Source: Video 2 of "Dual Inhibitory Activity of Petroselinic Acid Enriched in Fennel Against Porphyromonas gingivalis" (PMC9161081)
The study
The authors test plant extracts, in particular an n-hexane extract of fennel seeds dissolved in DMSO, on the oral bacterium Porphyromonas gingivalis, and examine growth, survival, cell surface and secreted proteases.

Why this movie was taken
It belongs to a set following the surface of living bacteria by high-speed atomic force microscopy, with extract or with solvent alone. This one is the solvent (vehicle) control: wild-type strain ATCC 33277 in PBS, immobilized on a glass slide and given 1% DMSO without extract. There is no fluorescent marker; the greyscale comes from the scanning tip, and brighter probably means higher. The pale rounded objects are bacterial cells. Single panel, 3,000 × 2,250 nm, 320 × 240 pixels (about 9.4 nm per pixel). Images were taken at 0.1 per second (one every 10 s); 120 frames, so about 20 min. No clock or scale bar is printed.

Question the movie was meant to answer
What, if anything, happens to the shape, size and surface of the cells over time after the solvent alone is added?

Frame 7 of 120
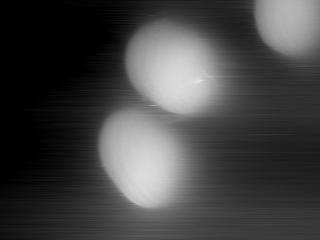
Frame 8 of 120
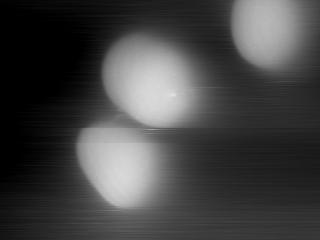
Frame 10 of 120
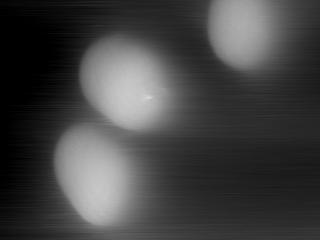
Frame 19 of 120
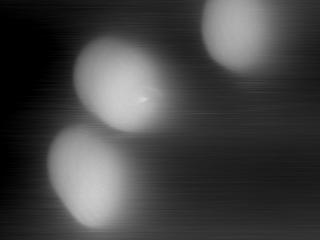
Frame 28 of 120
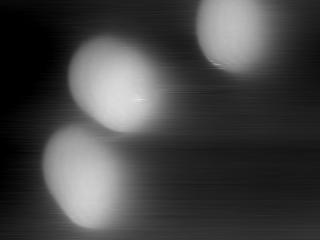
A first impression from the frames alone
A strand-like ridge bridges the two whole cells and is lost within about a scan. Seen: a faint slanted ridge, a few hundred nanometres long, appears in the first minute (frames 4-7). It shows weakly in the gap at intervals (for example frames 28 and 41-45) and is clear in frame 80. It then breaks into streaks (frames 82-83) and is not clearly seen again, although tracking stays good. It lies oblique to the scan lines and keeps its place relative to both cells during field drift, which favours a real object. Known: this strain makes long FimA fimbriae, and its cells can be connected by fimbrial bundles (PMC12785474, cited in the notes). Inference: a fimbrial bundle or stretched outer-membrane material joins the cells and the tip broke it. All cells read higher at frames 80-82, just before the loss, so firmer tip contact may have cut it. A tip effect in the narrow gap remains possible.

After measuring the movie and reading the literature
A faint strand between two bacteria disappears mid-movie
In one pair of living gum bacteria a faint strand shows in 17 of 68 usable scans, mostly the brightest ones, and in effect none after one disturbed scan, which may mean the scanning tip tore it, although that cause could not be tested.

Porphyromonas gingivalis cells stick to one another with long hair-like fimbriae. The first reader saw a faint ridge bridging two cells in a solvent control and suggested that the tip broke it. The decisive tests, comparing scan directions and imaging cells without fimbriae, cannot be run here, and only one pair and one loss are available.

The ridge is there. With frames aligned on the cells, it runs obliquely from the lower cell's flank to the bottom of the upper cell and keeps its place while the field drifts some 70 pixels. It stands above both sides in 17 of 68 usable frames up to frame 82 and in 1 of 36 afterwards, that one at the cell edge. A background patch never passed; the opposite slant passed 4 times. The ridge is weak, 3 to 7 grey levels.

The loss is less certain than it first looked. The ridge is seen mainly in bright frames (correlation 0.68), and 18 usable frames in a row up to frame 77 lacked it before it returned. Leaving out the early frames, the contrast is 7 of 42 against 1 of 36 (p = 0.06). In its favour, among the brightest frames it shows in 13 of 22 before frame 83 and 0 of 10 after. In frame 83 streaks cross this gap, and the upper cell's lower edge is then steeper, while the third cell's edge is unchanged; but the lower cell's edge also varied at that time. A shift of the rim or of feedback could have hidden an intact strand.

Two of three other movies opened show material in one gap: a clearer oblique strand in Video_3 (15 of frames 1-16) and a lasting lump in Video_1. A touching pair in Video_4 gives 3 weak hits in 19 frames and no strand by eye. None repeats the loss.

The paper's text reports no obvious change in controls. Its supplementary images of solvent-treated cells show threads joining neighbours, unlabelled and undiscussed. PMC12785474 identifies bundles of FimA fimbriae joining cells of this strain, and also describes membrane tubes. A strand here is therefore expected; its disappearance in live cells is what I did not find in print.

My judgement: real intercellular material, about 70%; most likely fimbriae; torn by the tip at frame 83, about 40%. It is a live, low-contrast example of a known structure, with a possible caution that scanning may disturb links between cells.

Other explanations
1. TIP OR FEEDBACK EFFECT IN THE GAP, about 25%. For: one scan direction; the ridge sits where the tip drops off the upper cell; visibility tracks brightness (0.68); the Video_4 pair gives 3/19 weak hits. Against: valleys between convex bodies give no ridge; background 0 hits, opposite slant 4; Video_3's strand is too strong for this. Trace/retrace could not be checked; the Video_4 pair is oriented differently.
2. NO BREAKAGE: A SHIFT OF THE UPPER CELL'S RIM, TIP OR FEEDBACK HID THE RIDGE, about 40% for the loss part. For: the edge becomes a flat step; the lower cell's edge steepness also changed around then (11.9, 22.5, 16.8); 18 negative frames had occurred before. Against: the third cell's edge is unchanged; 0/10 bright frames later.
3. MEMBRANE TUBE OR VESICLE CHAIN, about 25% of the real-object cases. For: tubes and vesicle chains are known in this strain. Against: vehicle-treated cells in the SEM mainly show thin threads.
4. EFFECT OF THE SOLVENT, under 5%. Figure 1D runs Area-2 to 17:20 and its 00:00 panel resembles roughly frame 16 (inference), so the ridge probably predates DMSO.

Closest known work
PMC12785474 (opened), nearest: FimA bundles 10-50 nm thick, entangled between cells, in ATCC 33277 and other strains, plus tubes and vesicle chains; it cites Meyer et al. 2023 for 'cell-cell knotting'. Same: strain and kind of link. Left as new: a candidate link seen in live, wet cells and its disappearance, in one pair.
PMC9161081 (source, opened): SEM of vehicle cells with unlabelled threads between cells; fixed samples, no loss.
PMC8538566 (opened): same microscope system and species with curry leaf extract; reports blebbing; no intercellular strand in the passages read.
PMC9769862 (not opened, abstract only): HS-AFM of vesicles binding and shifting on living bacteria; another species and structure.
Searches for tip-broken links between live bacteria found nothing close.

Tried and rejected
Plain brightening clips the cells and hides the ridge. A first line score also fired on the sharpened cell edge in frames 85-101; replaced by a two-sided test. No duplicated frames and no saturation. 'Firmer contact cut the strand' was not established: brightness rose before the loss (about 195 to 212), but brightness also makes the ridge easier to see (0.68) and equal brightness earlier (frames 28, 45) did not remove it. 'Loss within one scan' was narrowed, since 18 negative frames preceded frames 78-82. Frames 41-43, cited by the first reader, do not pass the test; frame 45 passes weakly. Height and force cannot be calibrated from the greyscale.

